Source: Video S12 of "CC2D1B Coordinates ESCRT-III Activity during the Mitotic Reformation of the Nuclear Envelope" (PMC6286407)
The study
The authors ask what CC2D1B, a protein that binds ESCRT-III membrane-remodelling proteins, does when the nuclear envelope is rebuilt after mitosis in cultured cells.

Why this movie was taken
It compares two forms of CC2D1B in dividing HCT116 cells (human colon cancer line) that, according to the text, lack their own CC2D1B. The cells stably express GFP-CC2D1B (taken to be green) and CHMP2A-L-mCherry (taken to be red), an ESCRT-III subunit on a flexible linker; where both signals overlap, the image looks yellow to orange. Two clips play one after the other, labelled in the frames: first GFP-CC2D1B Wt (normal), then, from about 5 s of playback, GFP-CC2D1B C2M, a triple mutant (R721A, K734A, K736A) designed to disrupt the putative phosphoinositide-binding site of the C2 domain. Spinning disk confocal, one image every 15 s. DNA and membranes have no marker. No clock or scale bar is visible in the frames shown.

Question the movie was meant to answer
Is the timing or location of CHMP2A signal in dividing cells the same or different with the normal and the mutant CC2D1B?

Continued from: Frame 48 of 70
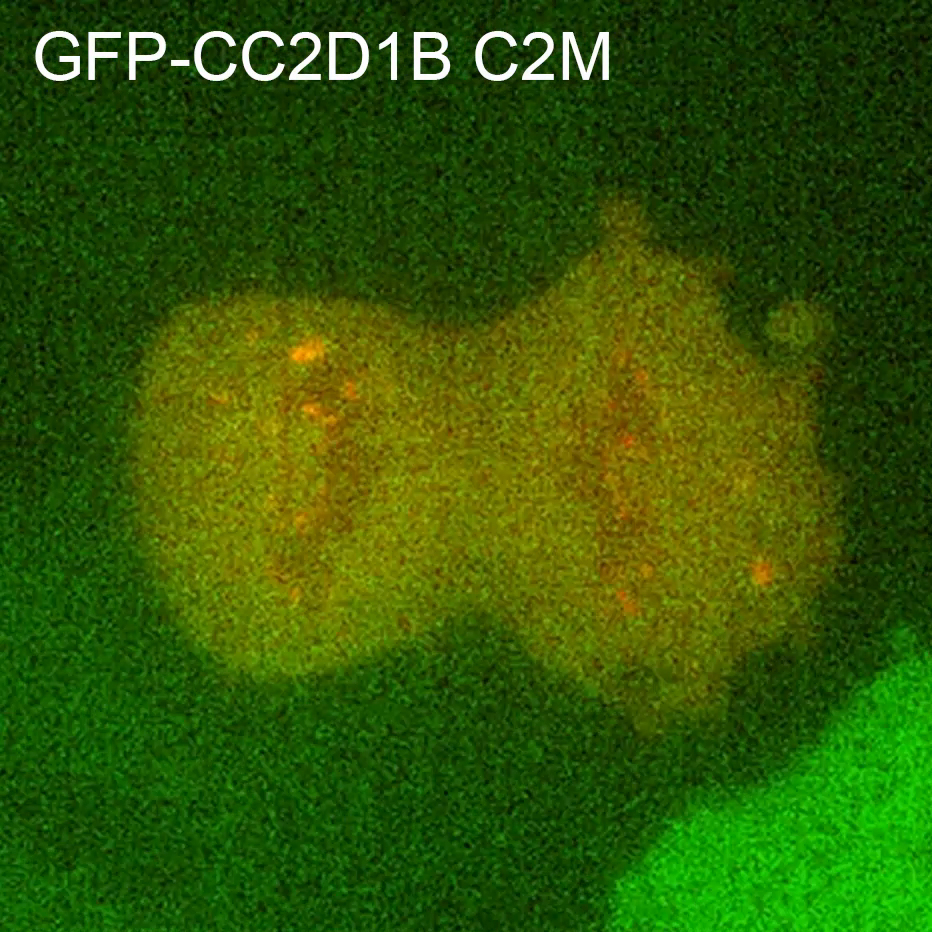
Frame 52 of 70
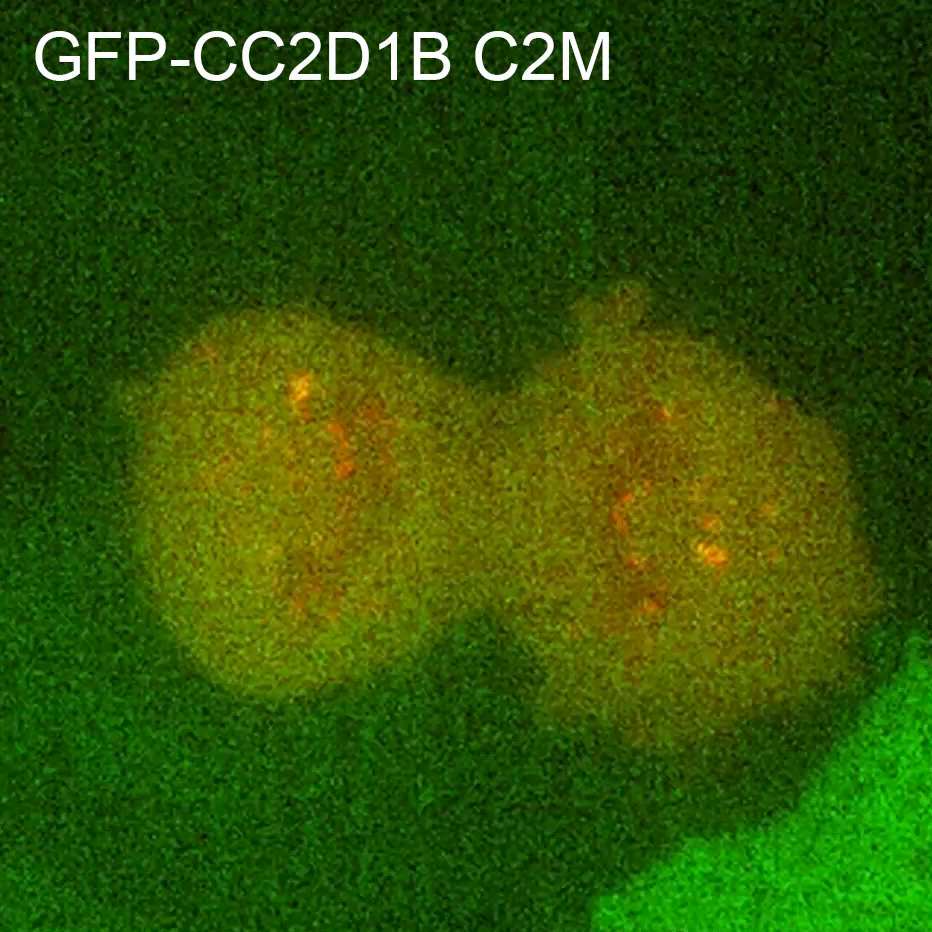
The mutant-expressing cell is at or near the height of its ESCRT-III wave. In the first daughter, CHMP2A's separate foci become a nearly continuous line on the chromatin's poleward face; in the second, a beaded arc follows chromatin that bows toward the furrow. This weakens my impression that mutant foci are sparse: assembly was probably still building. The furrow is now at roughly 50–60% of the daughters' width, a stage at which the normal cell's foci were also strong, so the peaks match by that clock.

Both rows remain mostly CHMP2A. Among envelope foci of similar CHMP2A brightness, the mutant's CC2D1B signal is about half as strong as the normal form's, whereas bodies off the chromatin carry similar amounts of either form. The mutant's loss is therefore selective for the envelope in this pair of cells, and not just dim expression. The first daughter's bright mixed body now stands clearly poleward of the CHMP2A line, supporting an endosome rather than envelope.

The second daughter's poleward body moves inward from near the cortex and ends as a bright cluster, fitting endosomes collecting near the centrosome. Meanwhile the furrow narrows further, and this daughter retracts most blebs and rounds.

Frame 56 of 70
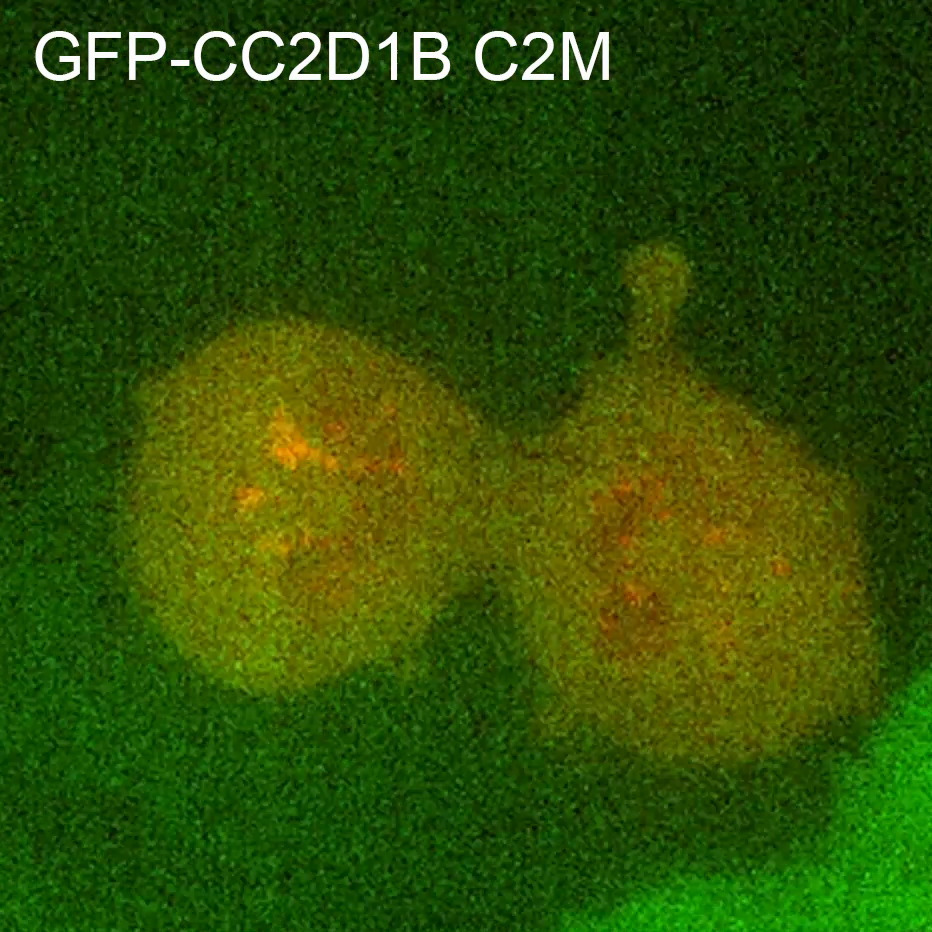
The mutant-expressing cell is starting to break up its ESCRT-III rows, though the wave has not ended. In the first daughter, the CHMP2A line on the chromatin's poleward face fragments early, leaving spots that reach across the chromatin toward the furrow. In the second, the beaded arc holds for about half the interval, then splits into separate foci. This is roughly three minutes after clear onset, close to when the normal cell's rows began to fragment. The mutation therefore has not obviously blocked turnover, probably by VPS4, but clearance must still be seen.

Mutant CC2D1B remains clearest with CHMP2A off the chromatin. In the first daughter these bodies string out, then gather into a bright poleward cluster, supporting the endosome reading; the second daughter's cluster disperses into dimmer spots or leaves focus.

The furrow narrows further, while the second daughter extends a bleb on a thin neck, showing continued cortical contractility.

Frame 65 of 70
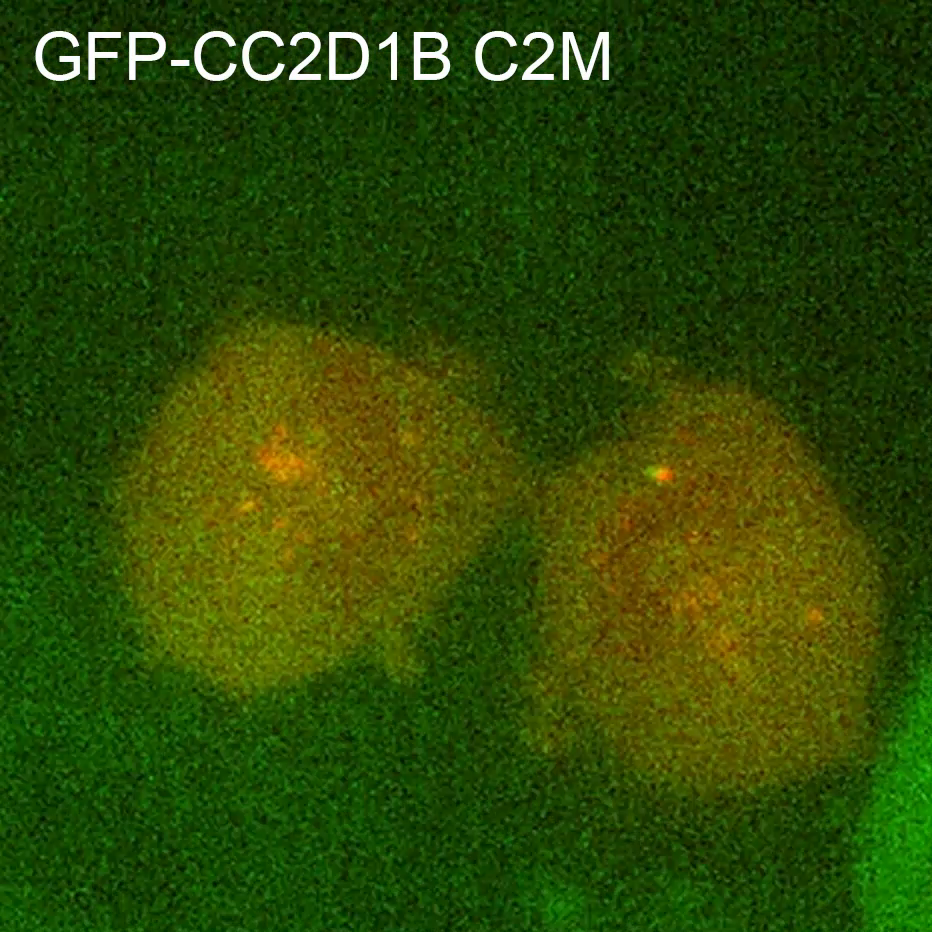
The mutant-expressing cell is clearing ESCRT-III from both new envelopes. In the first daughter, CHMP2A's remaining foci fade early to a few faint spots; in the second, dimming foci persist along the chromatin until late, then become hard to tell from background. That puts the wave at roughly five minutes from clear onset, about the same as with normal CC2D1B, although here the first daughter clears first and in the normal cell the two cleared almost together. In this one pair of cells, disrupting the putative phosphoinositide-binding site therefore does not visibly prevent CHMP2A recruitment, spreading or removal, although membrane sealing is not tested.

The first daughter's mixed cluster outlasts the envelope foci, supporting an endosomal identity, while the second's re-forms and then dims. A bright spot also appears near the second daughter's chromatin with its two signals side by side, probably a vesicle moving between exposures rather than a new envelope focus.

The furrow narrows to a small contact, and the necked bleb disappears, by retraction or by leaving focus.

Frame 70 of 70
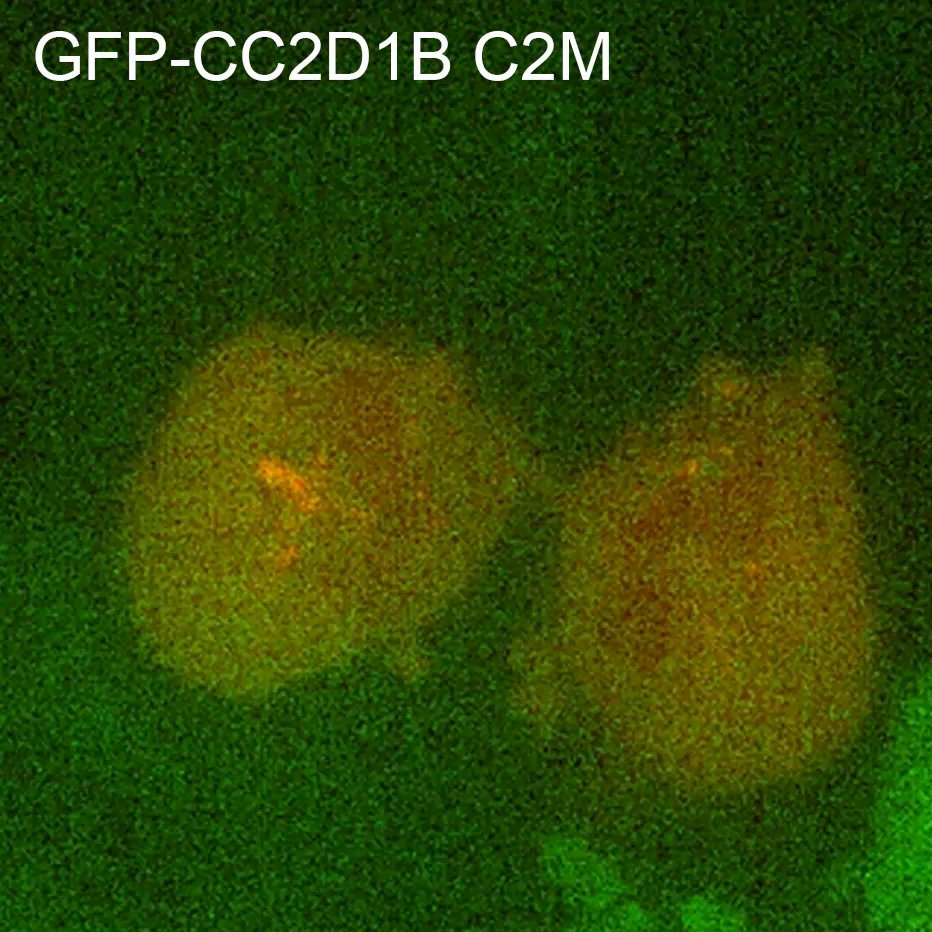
The daughters have finished the ESCRT-III wave at their envelopes: CHMP2A builds no second row around either chromatin mass, and the last faint traces along the second daughter's chromatin fade. Both masses stay dark, so neither protein visibly enters the new nuclei.

CHMP2A now remains mainly off the envelope. The first daughter's poleward cluster compacts, then draws out into a short rod with a smaller spot nearby, probably endosomes being rearranged along microtubules near the centrosome. The second daughter's poleward cluster fades or leaves focus. Its two-signal spot becomes a single spot in the next exposure, supporting a moving vesicle, then gives way to a faint streak.

Cortical protrusions persist, and the daughters still touch at a narrow point, so abscission is not shown.

Overall, CHMP2A's timing and location look similar with both CC2D1B forms; what differs is CC2D1B, which marks the envelope foci in the normal form and is weak there in the mutant. CHMP2A can therefore assemble without strong CC2D1B at the same sites. This does not show that the mutant works: CHMP2A might assemble like this without any CC2D1B, and this movie has no such control. One cell per form also cannot exclude subtle differences.

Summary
As the ER wraps anaphase chromatin, ESCRT-III is known to assemble at remaining holes and help seal them before VPS4 removes it. At 15 s per frame, the normal cell starts in anaphase with CHMP2A and CC2D1B diffuse. At about 1 min (frame 5), with the furrow narrowed to about 87% of the daughters' width, CHMP2A foci gather mainly on the poleward faces of both chromatin masses, and CC2D1B joins many of them. They are strongest around frames 11–14, spread to the chromatin ends and furrow-facing sides, fragment from about 3.5 min, and are almost gone by 6.75 min (frame 28).

The C2M cell repeats the CHMP2A sequence. CHMP2A is mostly diffuse through frame 40 (1.5 min into its clip), apart from a few spots beside the chromatin; clear foci form at frames 43–44 (2.25–2.5 min), again at about 87% furrow width. They peak near frames 49–52 (3.75–4.5 min), break up by frame 56 and are largely cleared by about frame 65 (7.75 min). Each wave lasts about five minutes. The mutant CC2D1B itself is weak at these foci. Poleward bodies, probably endosomes, follow a separate schedule. Neither membrane sealing nor abscission is shown.

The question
Partly. CHMP2A's timing and location look similar with both forms: clear foci at the same furrow width, poleward faces first, strongest at about half to two-thirds furrow width, cleared after about five minutes (normal: frames 1–28; mutant: frames 40–65). One small CHMP2A spot beside the mutant cell's first mass recurs from about frame 39, before the furrow indents, and lies in the later row, so a slightly early start at single sites is possible. What clearly differs is CC2D1B: at envelope foci of similar CHMP2A brightness the mutant gives about half the normal signal. Similar CHMP2A behaviour does not show that the mutant is functional. In companion ESCRT-III movies of this study, two control cells build their strongest rows only when the furrow is nearly closed, while two CC2D1B-silenced cells do so at about half furrow width. Both cells here resemble the silenced ones by that clock, so this pair shows no return to the later timing by either form. Labels, expression and furrow speed differ between those movies, so this is a caution, not a result. With one cell per form, no anaphase onset and no CC2D1B-lacking cell alongside, a modest advance in the mutant and the degree of rescue remain open.

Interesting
1. Mutant CC2D1B is reduced at envelope foci but not in poleward bodies, where it matches the normal form (frames 43–59 against 8–19). The companion movie of CC2D1B alone agrees: the normal form makes envelope foci and the mutant makes no clear ones. The binding site may hold CC2D1B on the envelope while binding to ESCRT-III suffices elsewhere. Confidence is good for the reduction, low for the cause. Test by quantifying both channels in many expression-matched cells, and with a mutant that cannot bind CHMP4.

2. Poleward clusters containing CHMP2A and CC2D1B outlast the envelope foci, notably in the normal cell's second daughter and the mutant cell's first (frames 28, 70). ESCRT-III may work on endosomes near the centrosomes under separate control. Confidence in the separate schedule is good; the identity is a guess. Test with endosome and centrosome markers, and dynein inhibition.

3. CHMP2A foci begin poleward and later reach the furrow-facing side in both cells. Holes may become sealable in sequence as different microtubules clear. Confidence is moderate for the order, low for the cause. Test with three-dimensional imaging of microtubules, envelope and CHMP2A.

